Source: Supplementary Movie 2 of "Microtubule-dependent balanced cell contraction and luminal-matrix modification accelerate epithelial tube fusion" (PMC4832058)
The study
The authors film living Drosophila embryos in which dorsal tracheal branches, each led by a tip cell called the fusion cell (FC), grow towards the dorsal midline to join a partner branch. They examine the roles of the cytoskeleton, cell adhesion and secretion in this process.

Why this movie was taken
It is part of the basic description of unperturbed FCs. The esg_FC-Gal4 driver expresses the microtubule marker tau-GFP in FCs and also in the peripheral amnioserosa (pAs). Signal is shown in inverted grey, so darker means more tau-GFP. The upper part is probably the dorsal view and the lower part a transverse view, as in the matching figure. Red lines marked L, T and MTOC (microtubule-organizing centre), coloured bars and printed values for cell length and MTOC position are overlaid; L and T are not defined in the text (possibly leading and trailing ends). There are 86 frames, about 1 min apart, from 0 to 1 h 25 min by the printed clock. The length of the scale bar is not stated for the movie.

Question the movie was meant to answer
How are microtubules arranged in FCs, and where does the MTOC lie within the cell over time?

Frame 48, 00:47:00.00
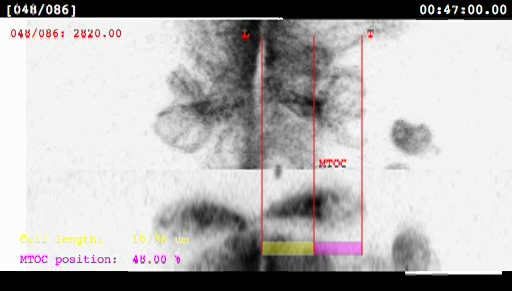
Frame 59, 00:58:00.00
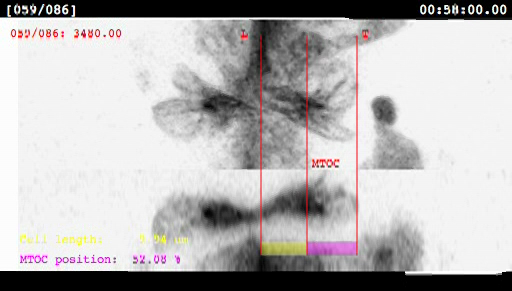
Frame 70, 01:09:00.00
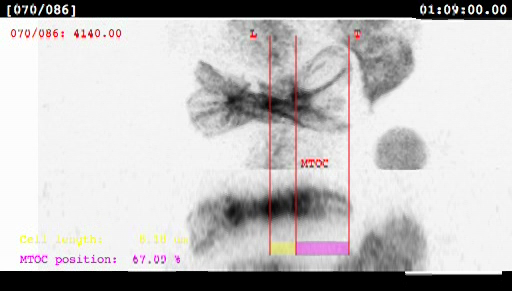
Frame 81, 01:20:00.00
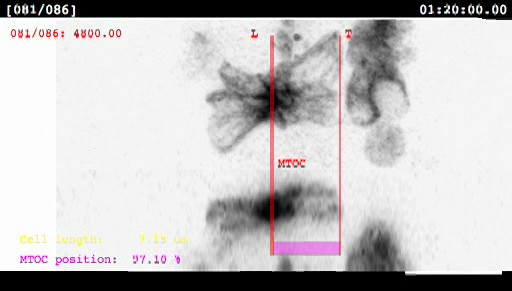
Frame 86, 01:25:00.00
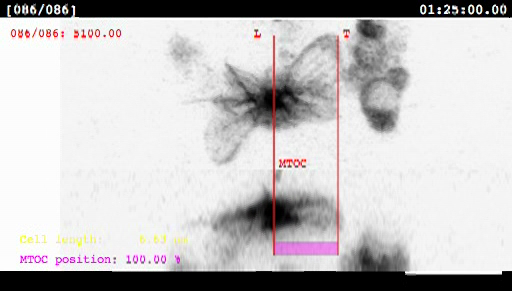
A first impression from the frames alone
A dense tau-GFP zone builds at the contact before the marked MTOC arrives, so the final hub may be partly new rather than only a migrated focus. Seen: by frames 64-71 dense tau-GFP already lies at the L mark between the two foci, while the measured cell's MTOC is still marked at about 63-68%. Between frames 73 and 76 the mark steps from about 76% to 92%, and the separate foci give way to one hub. Inference: besides two MTOCs moving together, a junctional non-centrosomal array could grow while the older foci weaken, or overlapping forward bundles could simply sum to a dark patch. These alternatives differ in microtubule polarity and in what organises lumen-directed transport.

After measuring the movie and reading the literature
Microtubules fill the contact before foci merge
In one filmed pair of fly tracheal tip cells, microtubule signal filled the new contact over about ten minutes while the two original microtubule foci were still separate, and all of it then closed into one hub as the cells shortened.

Tests that are missing come first. No movie opened shows a centrosome, microtubule minus ends or EB1 during hub formation, so nothing here tests who nucleates or anchors the final hub. The evidence is one cell pair, and a separate middle focus was seen in neither of the two other informative tau movies.

When two tracheal fusion cells meet, each carries a microtubule focus towards its rear. The paper says this organizing centre then moves to the contact. The first reader asked whether the hub is a moved focus or partly built on the spot.

In this pair, tau-GFP along the axis has two peaks and a dip at the contact until about frame 60. The dip then fills: beside the masked red line, darkness rises from 0.64-0.82 of the lateral peaks (frames 48-60) to 0.92 in frame 64 and 1.02 in frame 71. A third component improves the fit in 8 of 8 frames 62-69, but little in 56-59. Lateral foci remain resolved 2.2-2.6 um away in frames 73-76.

Several measurements limit this. The fitted middle is as broad as the fit allows, and frame 70 hardly needs it. Subtracting the amnioserosa leaves a plateau, not a separate peak. The old foci do not fade beforehand. The MTOC mark does not jump; it passes through 75.8, 81.4, 88.9 and 91.8%. Still, in frames 75-77 it lies about 1 um from the darkest point, inside the plateau, so it no longer follows a clear focus.

Simple summing of superposed bundles is unlikely, because both panels behave like maximum projections. The outer edges of the dense zone close from 12.2 to 4.5 um, resembling the converging junctions of contracting control cells in Movie 13. The paper's EB1, Nod-LacZ and PACT data put plus ends forward and centrioles at the rear. I infer that forward bundles accumulate at the junction while shortening brings the foci in.

A junctional non-centrosomal array is possible but unproven. Fig. 4b keeps centrioles near the stalk side while the movie's MTOC reaches 100%; different length definitions may reconcile them. Such arrays are known in other tracheal cells.

Movies 10 and 3 both show tau filling the contact, Movie 10 unsteadily. The source reports the bundles and the end state, and Fig. 1d at 1:00 shows the bridge, but it skips this interval. What remains is a modest refinement of timing in one pair.

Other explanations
(a) A new non-centrosomal array anchored or nucleated at the junction. FOR: in-place growth; centrioles reported proximal; apical ncMTOC known in tracheal cells. AGAINST: no weakening of the lateral foci before merger; a broad middle, not a focus; known FC polarity puts plus ends at the contact; a centriole lies in the tau fan before merger. About 15%.
(b) Pure travel of two MTOCs with nothing in between. FOR: the text and converging tracks here and in Movie 3. AGAINST: the contact fills about 10 min before merger. About 10% as the sole account.
(c) Overlap of blurred or crossing bundles in projection. FOR: bundles from both cells cross at the contact; the middle component is broad. AGAINST: the panels behave as maximum projections, which do not add superposed layers, though blur within a voxel can. About 7%.
(d) Overlay line, amnioserosa or display limits. FOR: line and amnioserosa lie at L, and subtraction removes the separate early peak. AGAINST: the filling survives line masking and continues after the amnioserosa has largely gone. About 3% for the whole effect; probably contributes to the early peak.

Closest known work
Nearest opened: PMC4832058 (source). Same cells and movie; reports bundles to the contact and the MTOC reaching it. Left as new: only the order and timing in one pair, that the contact fills about 10 min before the foci merge, and that the printed MTOC mark then lies inside a plateau rather than on a focus.
PMC6162459 (review, trachea section opened): MTOC activity moves from centrosome to apical membrane in invaginating tracheal cells via Spastin and Piopio; same class as rival (a), but an earlier stage and not tip-cell fusion in the passages read.
PMC7661041 (not opened): Shot links microtubules and actin for lumen growth in terminal cells; different cell type.
PMC8253823 (not opened): release and capture builds a non-centrosomal array in salivary gland; another organ.

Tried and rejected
An abrupt MTOC step in frames 73-76: rejected, gradual. Weakening of old foci before merger: not seen. Total grey as tau mass: rejected; it falls about 18% from frame 60 to 86, but the panels look like maximum projections. Three-peak fits from frame 72: discarded as unstable. First Movie 13 line detector found nothing; the repaired one found three lines in 20 of 22 sampled frames. Movie 3: two tracks converge and the gap fills, no clear third track. Movie 10: tau at the E-cadherin contact over the mean lateral maximum goes from 0.14 (24 against 142/200) to 0.92 (132 against 143/144), but not steadily (0.75 in frame 84, 0.58 in 111), with brightness jumps near frames 27 and 114 (the 0.89 in my first version was an arithmetic slip). Not run: the same peak fit on movies 3 and 10, and a fit after amnioserosa subtraction. Cannot be run: centrosome, minus-end or EB1 tracking in the hub.

